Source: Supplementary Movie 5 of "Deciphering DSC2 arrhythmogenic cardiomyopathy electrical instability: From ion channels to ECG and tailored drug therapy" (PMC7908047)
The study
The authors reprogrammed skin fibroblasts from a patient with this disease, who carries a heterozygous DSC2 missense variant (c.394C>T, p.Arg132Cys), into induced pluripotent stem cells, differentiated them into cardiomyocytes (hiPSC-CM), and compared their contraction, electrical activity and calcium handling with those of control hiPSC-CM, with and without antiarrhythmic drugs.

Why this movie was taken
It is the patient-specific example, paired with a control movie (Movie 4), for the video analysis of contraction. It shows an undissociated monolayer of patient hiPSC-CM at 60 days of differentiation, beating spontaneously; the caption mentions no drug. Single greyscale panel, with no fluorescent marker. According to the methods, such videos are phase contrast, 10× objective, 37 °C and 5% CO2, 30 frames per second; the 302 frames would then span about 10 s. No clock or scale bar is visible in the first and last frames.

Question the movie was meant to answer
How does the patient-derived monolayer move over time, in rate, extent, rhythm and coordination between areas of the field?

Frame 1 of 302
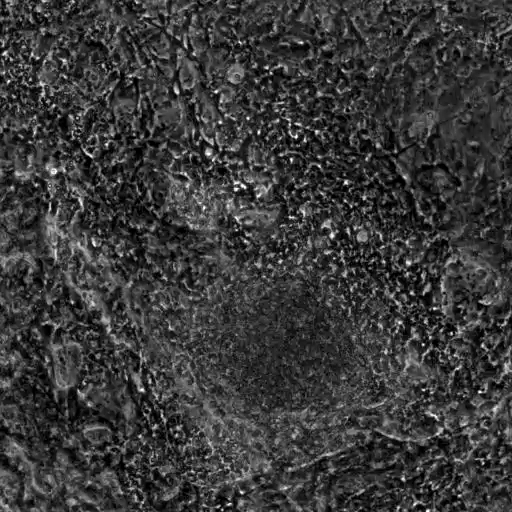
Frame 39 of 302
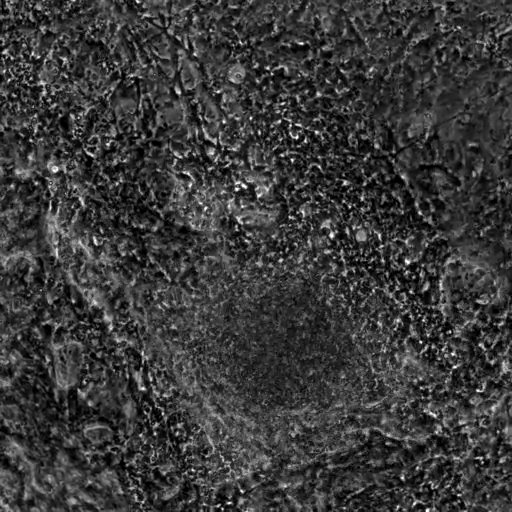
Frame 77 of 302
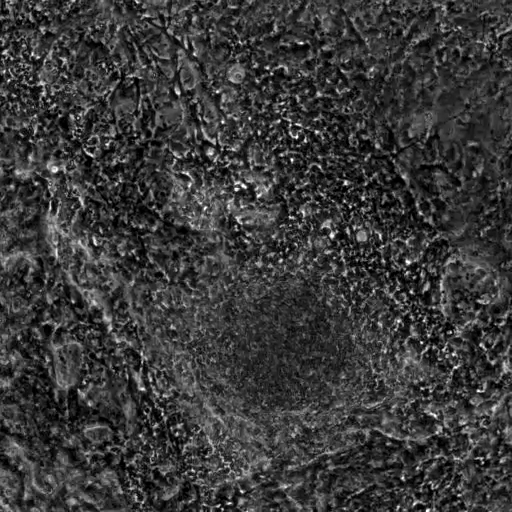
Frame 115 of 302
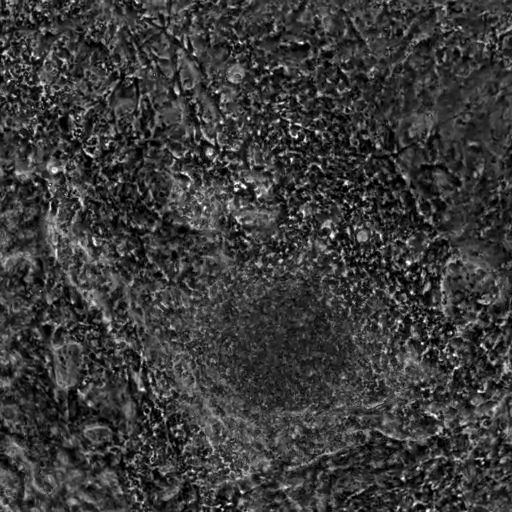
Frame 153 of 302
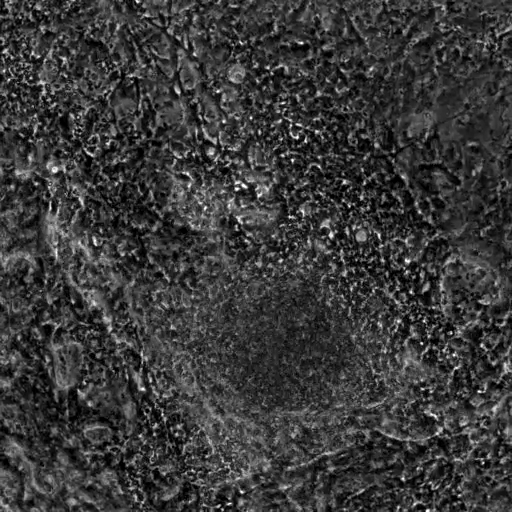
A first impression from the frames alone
Every run between rests has an odd number of beats, so a hidden two-beat order survives every pause. Notes made during viewing give 17 runs of 3, 5, 1, 5, 5, 3, 5, 5, 3, 3, 1, 7, 1, 5, 5, 7 and 7 beats (71 in all). The contact sheets are too sparse for a recount. If odd and even runs were equally likely, 17 odd in a row would occur about once in 130,000. Counted in short-interval steps, all 16 rests fall on the same alternate step through the whole clip. In clinical electrocardiography an odd-number rule is the known signature of concealed bigeminy, where an alternating process continues but shows only some of the time. By inference, this sheet may have (a) a basic rhythm of 44 beats with one coupled extra beat in 27 of the 43 gaps, or (b) a fast driver whose impulse can fail only on every second cycle, as in alternating recovery of excitability. The background describes arrhythmia but not this rule.

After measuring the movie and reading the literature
Every burst of heartbeats has an odd count
In the one available clip of a patient's heart-muscle sheet, all 17 bursts had 1, 3, 5 or 7 beats and none had an even number; this fits one quick extra beat slotted between regular beats, but the cause is untested and nothing shows that a hidden order survives the pauses.

What could not be tested comes first. The movie shows movement only, so the origin and cause of the beats are unknown. There is no second patient movie. And because all 16 rests are one missing step long, whether any order persists through a pause cannot be tested.

What is seen: heart-muscle cells from a patient with a DSC2 variant beat as a sheet in rapid bursts with short rests. A recount gives 71 beats in 17 bursts of 1, 3, 5 or 7, so 17 of 17 are odd, exactly as the first reader wrote. Three of four quadrants agree; the fourth splits one burst, and only 5 of 16 small tiles give the exact list. The rule therefore holds for the sheet as a whole in this clip. The counter recovers even runs in synthetic data (199 of 200), and there are no duplicated frames. The rule was picked after viewing.

The claim that a hidden order survives every pause does not follow. If each burst is a basic beat followed by any number of 'extra plus basic' pairs, every burst is odd and the order can restart after each rest. Classical concealed bigeminy fits poorly: one, two or three basic beats separate extra beats.

I favour coupled extra beats at about 50%. Basic beats are 6.15 frames apart without an extra beat and 7.24 with one (similar by onset), as expected if an extra beat slightly delays the next. But the labels come from parity, and a short gap is also typical of Wenckebach-type failure. A fast driver failing on alternate cycles stays at about 33%. Slightly longer first intervals (not significant) and evenly grouped extra beats lean its way; lack of progressive lengthening leans against.

Even and odd interior beats were not told apart (accuracy 0.45, null 0.50 +/- 0.05), but the test sees only differences of about 15% or more. Odd beats were about 5% smaller, with p=0.053, so weak alternation is not excluded.

The control sheet beats singly every 7.28 unique frames. The nominal patient rate exceeds every plotted value, so the file was probably speeded up.

The paper reports more aberrant contractions and shows dropped action potentials. Its contraction figures, including S10 and S11, give no burst parity. The nearest opened paper models bigeminy with stem-cell heart cells. What is left as new is small: one clip with 17 odd bursts, of a known family of rhythms.

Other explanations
1. Fast driver (about 3.6 frames) that fails only on every second cycle: alternating recovery or Wenckebach on alternate beats. About 33%. For: one missing step per rest; grouping more even than chance; gap shorter than two intervals; first interval and first three-beat cycle slightly longer than later ones (3.73 v 3.59, p=0.24; 7.32 v 7.17, p=0.10), the direction typical of Wenckebach; small possible size alternation (0.953, p=0.053). Against: a strictly fixed driver with clean block predicts a gap of 7.2, not 6.15; no progressive lengthening before failure (7.32, 7.15, 7.21); no alternation of about 15% or more in shape.
2. Re-entrant bursts or two coupled pacemaker regions locked 2:1. About 8%. For: fast regular runs that stop and restart. Against: plain re-entry does not forbid even runs; beat origin is unresolved at this sampling, so untested.
3. Re-timing, sampling or splice artefact. About 5%. For: implausible rate at 30 fps and repeated frames in the control file. Against: no duplicates here, linear phase, synthetic even runs recovered. Uniform speed-up changes rates, not parity.
4. Chance with a rule chosen after viewing. About 4%. One clip, 17 runs; uncorrected odds about 7e-5 or less.

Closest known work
NEAREST OPENED: PMC12900431 (passages): phase resetting in spheroids of human stem-cell heart cells, used to model parasystole, bigeminy and trigeminy in Holter records, counting normal beats between ectopic ones. Same: coupled rhythms in human stem-cell heart cells and beat counting. Differs: light-stimulated spheroids and patient ECGs, no spontaneous DSC2 sheet and no all-odd burst rule in the passages read. Left as new: 17 of 17 odd bursts in one spontaneous patient sheet.
PMC6393571 (opened): alternating Wenckebach in atrial flutter; failure falls only on impulses passed by a 2:1 level. Same: two-beat constraint on failure. Differs: AV node, 2:1 and 4:1.
PMC4452796 (passages): neonatal rat monolayers with re-entry and pauses between bursts. Same: spontaneous bursting in sheets. Differs: pauses over 3 s, no parity.
PMC3984432 (passages): video analysis of human stem-cell heart cells; the search words returned only references, so not a test.
PMC6311727 (abstract opening only): concealed pulmonary-vein bigeminy.
Could not be opened: PMC21500 and PMC8183894. The clinical odd-number rule of concealed bigeminy is recalled from general knowledge; no search returned a paper stating it.

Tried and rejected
Superposed-template fit left 12% residual; its gaps (6.04 and 7.31) agree with simple peaks but were not relied on. Trough-crossing intervals jumped between about 3 and 4 frames from sampling; replaced by phase regression. Apparent short-long alternation of 3.0/4.1 frames in some runs was judged a sampling beat of a roughly 7-frame cycle. Unbalanced nearest-neighbour test was biased by class size and redone balanced. Fixed-threshold crossings gave 69 crossings, 17 long gaps of 6.34 +/- 0.96, and missed two beats; replaced by per-beat onsets. Small weak-motion tiles unreliable at fixed thresholds. My earlier argument that the short gap rules out a blocked driver was dropped: it rules out only a strictly fixed one.

